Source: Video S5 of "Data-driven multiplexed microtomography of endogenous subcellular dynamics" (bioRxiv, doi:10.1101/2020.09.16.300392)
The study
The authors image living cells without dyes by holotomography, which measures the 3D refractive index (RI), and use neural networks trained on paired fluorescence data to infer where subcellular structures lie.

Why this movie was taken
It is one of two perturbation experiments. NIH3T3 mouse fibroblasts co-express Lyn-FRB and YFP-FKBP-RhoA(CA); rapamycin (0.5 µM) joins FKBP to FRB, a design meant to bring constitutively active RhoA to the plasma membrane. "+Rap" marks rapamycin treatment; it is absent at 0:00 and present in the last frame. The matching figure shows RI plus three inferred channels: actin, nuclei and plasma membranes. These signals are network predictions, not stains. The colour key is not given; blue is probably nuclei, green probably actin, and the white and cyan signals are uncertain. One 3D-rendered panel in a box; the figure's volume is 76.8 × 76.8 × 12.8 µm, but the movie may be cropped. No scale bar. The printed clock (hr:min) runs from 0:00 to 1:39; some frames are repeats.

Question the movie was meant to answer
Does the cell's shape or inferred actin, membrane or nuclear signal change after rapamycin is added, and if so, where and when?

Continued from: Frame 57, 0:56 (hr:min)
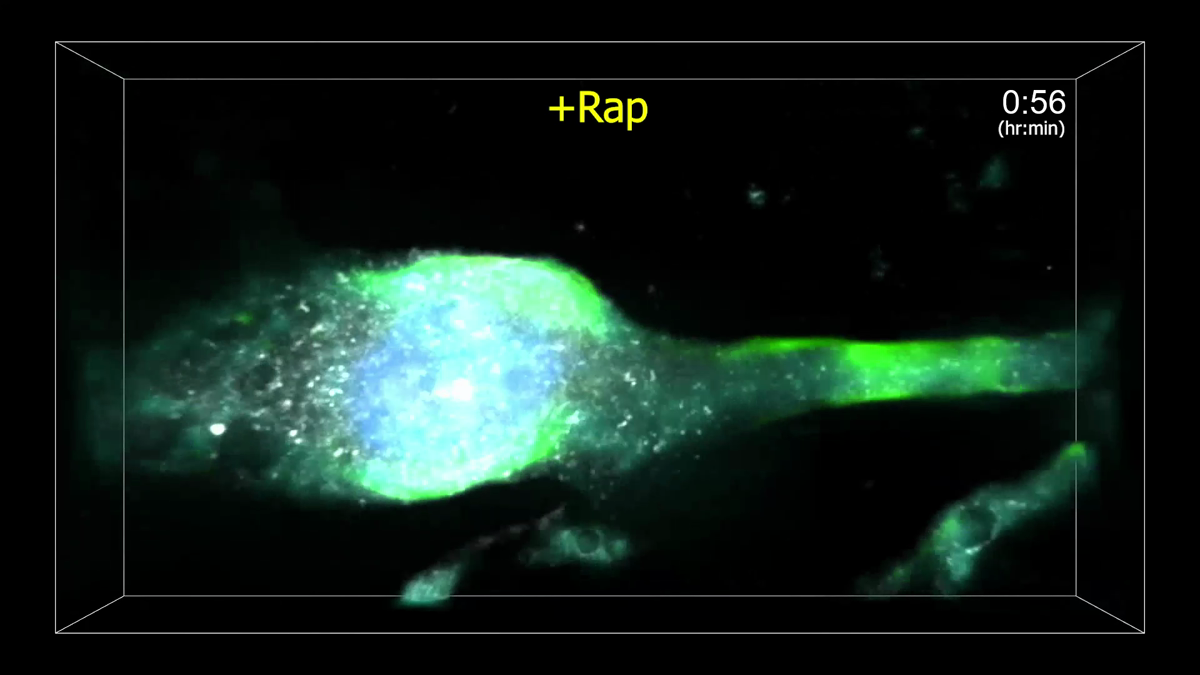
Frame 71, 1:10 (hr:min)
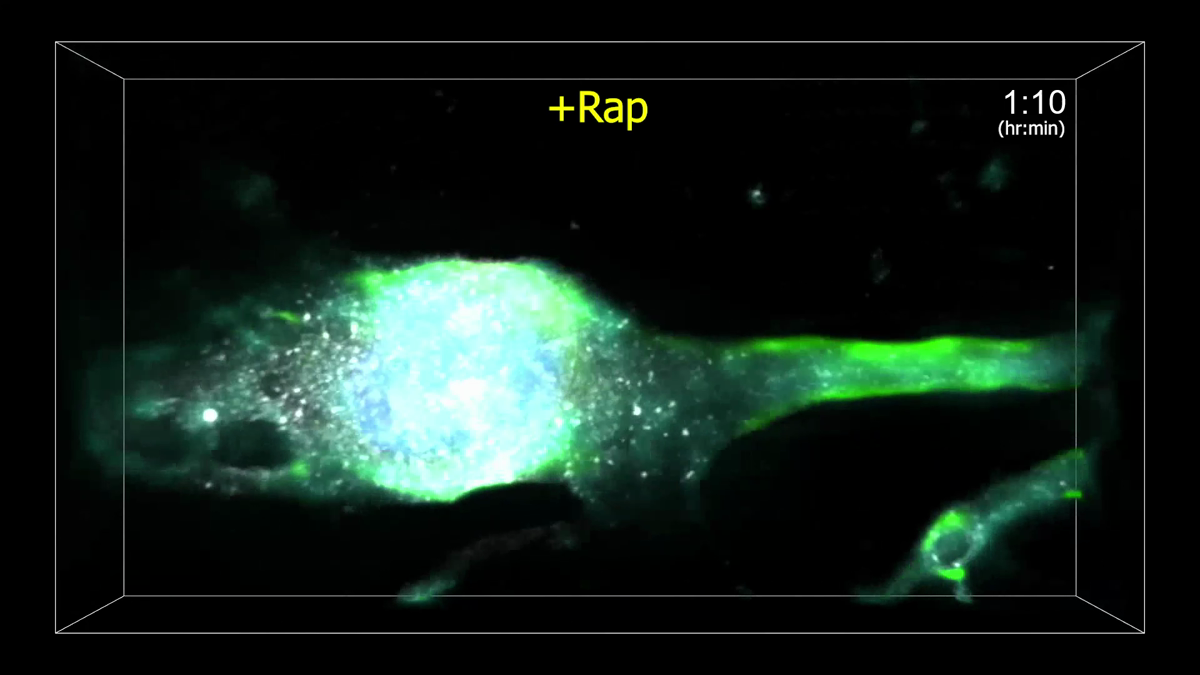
The fibroblast is rounding its perinuclear body into a compact mound. Inferred membrane and nuclear signals overlap and intensify across it, mostly after 1:05, until the nuclear boundary is hard to trace and the inferred actin band on the lower side is largely masked or lost. The measured refractive index rises with them, so more material is really stacked there; cells rounding up to divide brighten in the same way elsewhere in this study. Sustained RhoA-ROCK contraction of the cortex would probably pile cytoplasm up like this, but the predictions are not firm evidence of a change within the nucleus.

The process redistributes its inferred actin: the full-width segment becomes longer bands along both flanks, and the lower one reaches a newly concave, widened base. Such an arc suggests tension between points that still hold.

The vacuole in the body below reaches the margin of this base by 1:00 and lies among its granules by 1:04, so that body was probably a ruffled protrusion of the fibroblast, or fused with it, and the vacuole another macropinosome taken in. Vacuole-like clearings enlarge in the broad region. The neighbour contracts around its own vacuole, with actin patches on its rim.

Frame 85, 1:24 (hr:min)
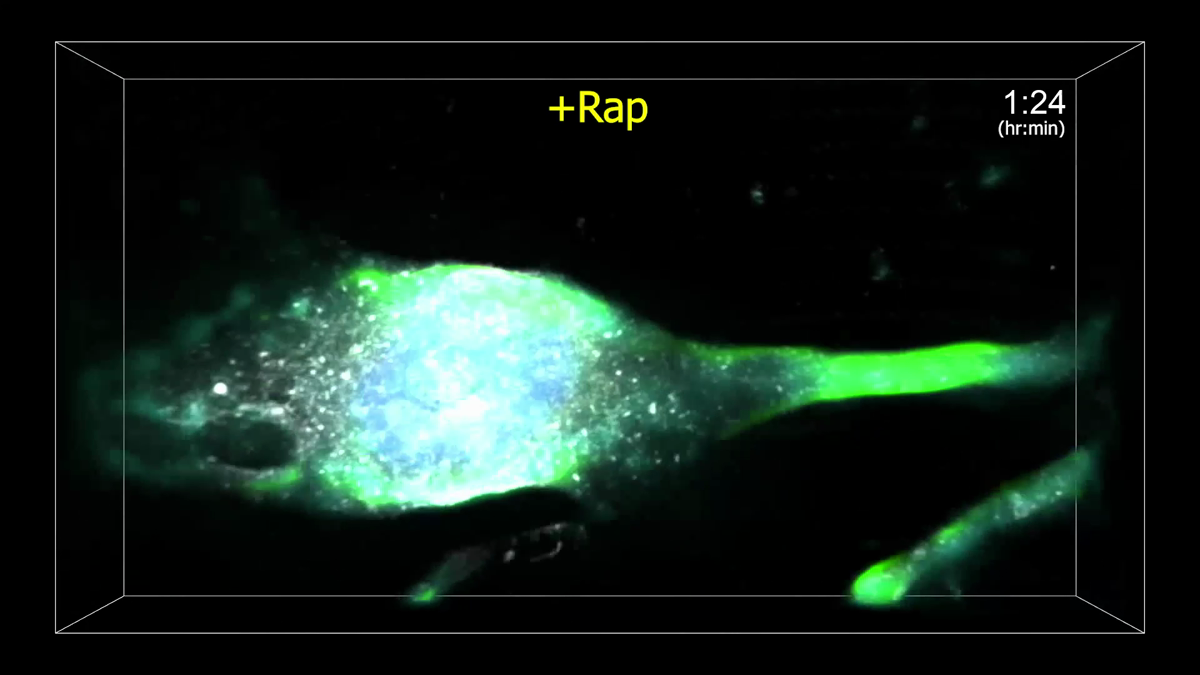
The fibroblast's body reaches its most compact state at about 1:12–1:14, when refractive index over the mound peaks and hides the nucleus almost completely, then begins to ease. Its shoulder slopes more gently toward the process by 1:24, and inferred actin is visible again at both corners of its lower side, so that band was probably partly masked rather than lost. The broad region keeps its large vacuole.

Contraction then looks stronger in the process, which narrows and draws its widened base into a smoother taper. Inferred actin along the two flanks merges from about 1:17 into a full-width segment, dense by 1:22–1:24, while the process's far end fades. This fits cortical bundles tightening around a cylinder, probably under sustained RhoA-ROCK activity. The segment's abrupt ends could also reflect the network responding to a thicker or denser stretch, especially as a similar segment came and went earlier.

The neighbour's vacuole slides toward its lower end and is no longer visible by 1:22, having collapsed or left the volume. The cell becomes a slim rod with an actin-rich tip at 1:24. Small ring-like bodies, probably vesicles, appear at the stub below.

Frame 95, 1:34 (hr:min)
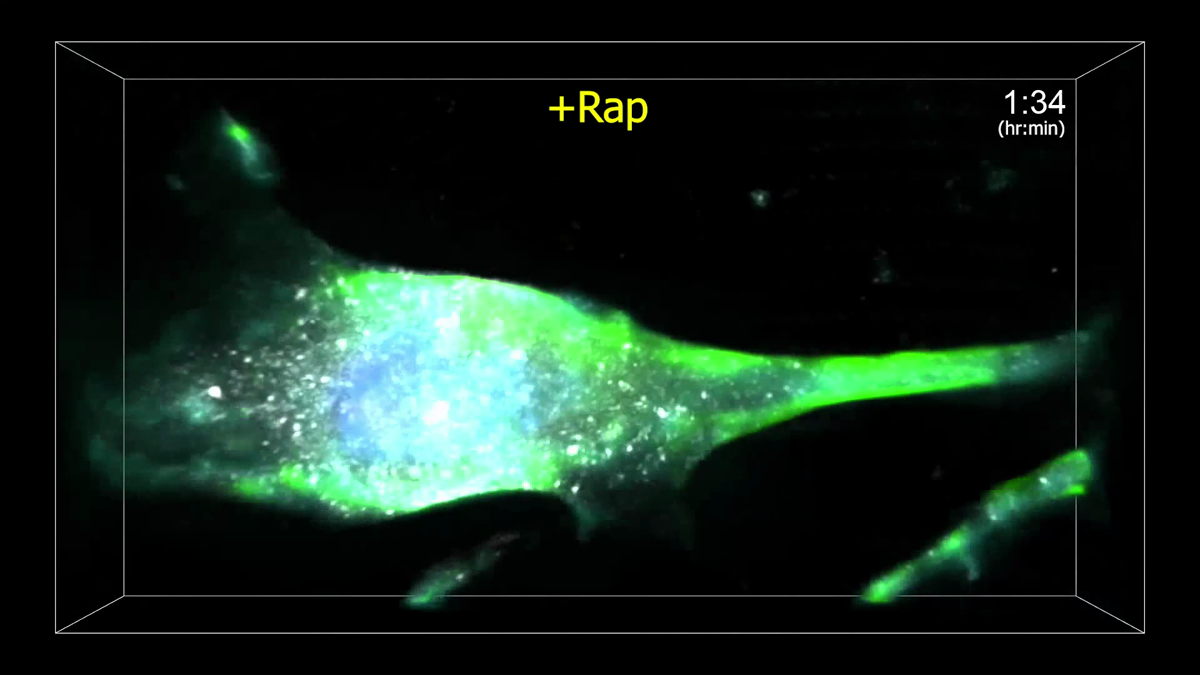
The fibroblast is now spreading and pulling at once: it pushes out thin cytoplasm at two places while inferred actin strengthens along the tense edges between them. At the broad end, a faint sheet grows from about 1:31 and by 1:34 reaches an actin-rich tip, joined to the body by a smooth concave margin. This resembles the transient extension at 0:34, so protrusion there probably recurs, though a neighbouring cell's edge could still supply the tip.

The base of the process widens again, reversing its earlier taper, and its lower side forms a thin, pointed foot between two concave arcs, probably anchored by new adhesions. From 1:29, inferred actin extends from the process along both flanks, and by 1:34 the upper band joins the actin over the body, which favours continuous bundles over an isolated prediction artefact.

The body becomes less mounded: refractive index and the overlapping perinuclear signals weaken, consistent with flattening, and the nucleus shifts toward the broad end. The broad region's vacuole fades by about 1:31, having collapsed, emptied or left the volume. RhoA activity may persist, but contraction no longer dominates everywhere. The neighbour stays slim and keeps the small side projection it already had.

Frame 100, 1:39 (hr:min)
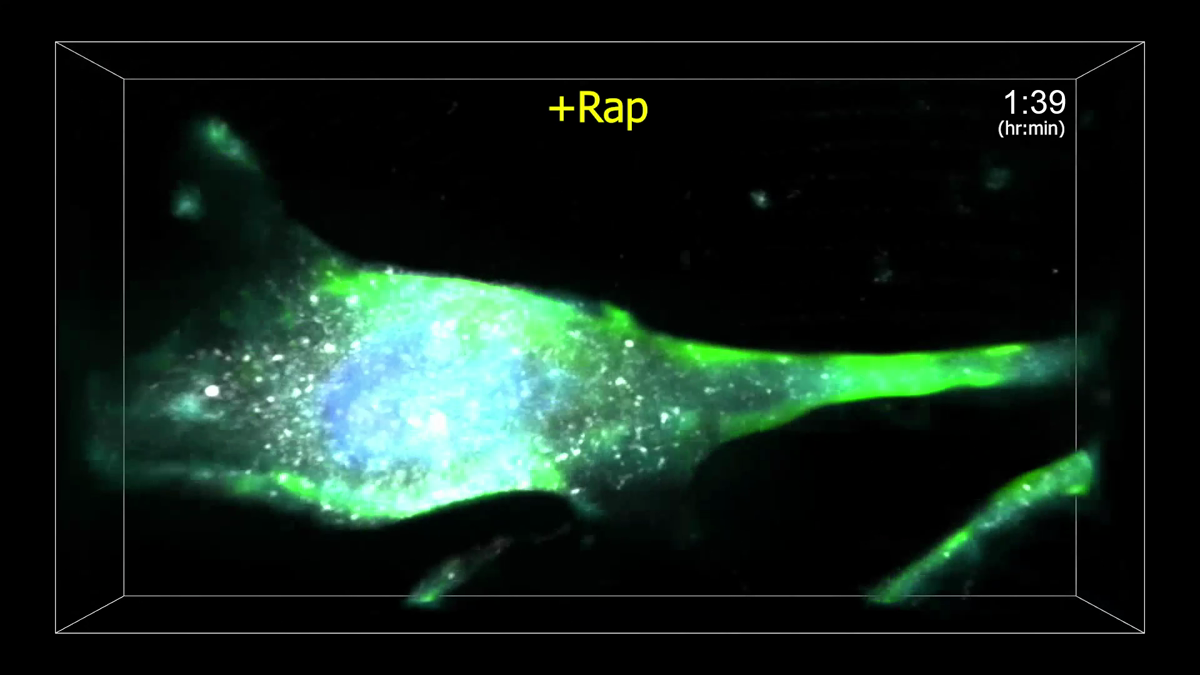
The fibroblast keeps spreading and thinning where its body meets the process, while contractile bundles probably stay along the edges. Granular cytoplasm widens beside the nucleus as inferred actin recedes there, and the shoulder flattens slightly. In the process, the dense segment splits into flank bands by 1:36, the upper reaching further out, then partly refills by 1:39. Such rapid reversal may be partly prediction flicker. The process still spans the volume to its edge, so any shortening beyond it is unseen.

The pointed foot shrinks by 1:36 and is only a faint, blunt margin at 1:39, so the anchorage suggested at 1:34 was weak or brief. At the broad end, the tip's inferred actin condenses by 1:36 and fades by 1:39, while its sheet persists. The neighbour's side projection thins to a faint thread.

Over the movie, the cell drew in, rounded and respread with repeated actin redistribution. This is compatible with RhoA-driven contractility, but without an untreated control, rapamycin's effect cannot be separated from normal motility. The nucleus ends close to where it began and may still be shorter than at the start, but overlapping signals hide too much of its boundary to be sure.

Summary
A fibroblast's shape reflects actomyosin pulling against adhesions. Bringing active RhoA to the membrane should increase that pull through ROCK and formins. At 0:00 this cell is spread, with a long process and an oval nucleus. Inferred actin rises along the process in an image first shown at 0:01 and held across the +Rap mark at 0:02, so its order relative to rapamycin is unresolved. The process-body edge becomes uneven by 0:04–0:06, and by 0:10 the body draws in as actin bands flank the nucleus. The broad end ruffles and extends a sheet from about 0:26 to 0:34; vacuoles form in the sheet by 0:36 and one is carried into the body by 0:49. The process loses much of its actin band and refractive index around 0:38–0:41, then regains the actin. From 0:49 the body rounds into a mound, most compact at about 1:12–1:14, probably through cortical contraction. The process then narrows, with a dense actin segment by 1:22–1:24. From about 1:31 to 1:39 the body flattens, its broad end respreads and cytoplasm widens beside the process. The process leaves the imaged volume, so whether its far end stays anchored cannot be seen.

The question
The movie answers this partly. Shape and inferred actin clearly change after rapamycin: the edge by 0:04–0:06, actin beside the nucleus by 0:10, and body rounding from 0:49 to a peak at 1:12–1:14, partly reversed by 1:39. The nucleus shifts toward the process until about 0:16–0:22, then drifts back to near its starting place, and is about a fifth shorter by 0:56; overlapping signals then hide its boundary, so lasting change is uncertain. Inferred membrane signal thins over the broad region, rims the ruffles and vacuoles, and intensifies over the perinuclear mound along with measured refractive index, which fits thickening of the body rather than more membrane. Cause remains open: the actin rise cannot be timed against rapamycin, there is one main cell and no untreated control, RhoA recruitment is not shown, and focus or cell thickness could alter the predictions.

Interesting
1. Contraction alternates with spreading, although this RhoA is constitutively active. In other adherent cells, Rho is amplified through GEF-H1 and limited by slower myosin feedback, which can give repeated contraction pulses (PMC7710677); a similar loop in endogenous Rho could run on top of the recruited RhoA. Confidence is moderate for the shape cycle, low for the mechanism. Test with a myosin reporter, a Rho activity sensor and traction force imaging, with rapamycin-only, inactive-RhoA and ROCK-inhibited controls.

2. The broad end has a thin extension toward nearly the same place at 0:00, 0:34 and 1:39, between withdrawals. It may reuse a lasting adhesion or retraction fibre, though a neighbour's edge could supply the tip. Confidence is low to moderate. Test with a membrane label in mosaic culture and tagged paxillin.

3. Folded, ruffle-like margins are followed by membrane-rimmed vacuoles that move inward, at the broad end (0:26–0:49) and below the process (0:44–1:04). This is the sequence expected of macropinocytosis, and in fibroblasts a burst of RhoA activity follows macropinosome closure (PMC4179697). Confidence is moderate that these are macropinosomes, low that recruited RhoA promotes them, since a vacuole and a folded sheet are already present at 0:00. Test with fluorescent dextran uptake, with and without rapamycin.

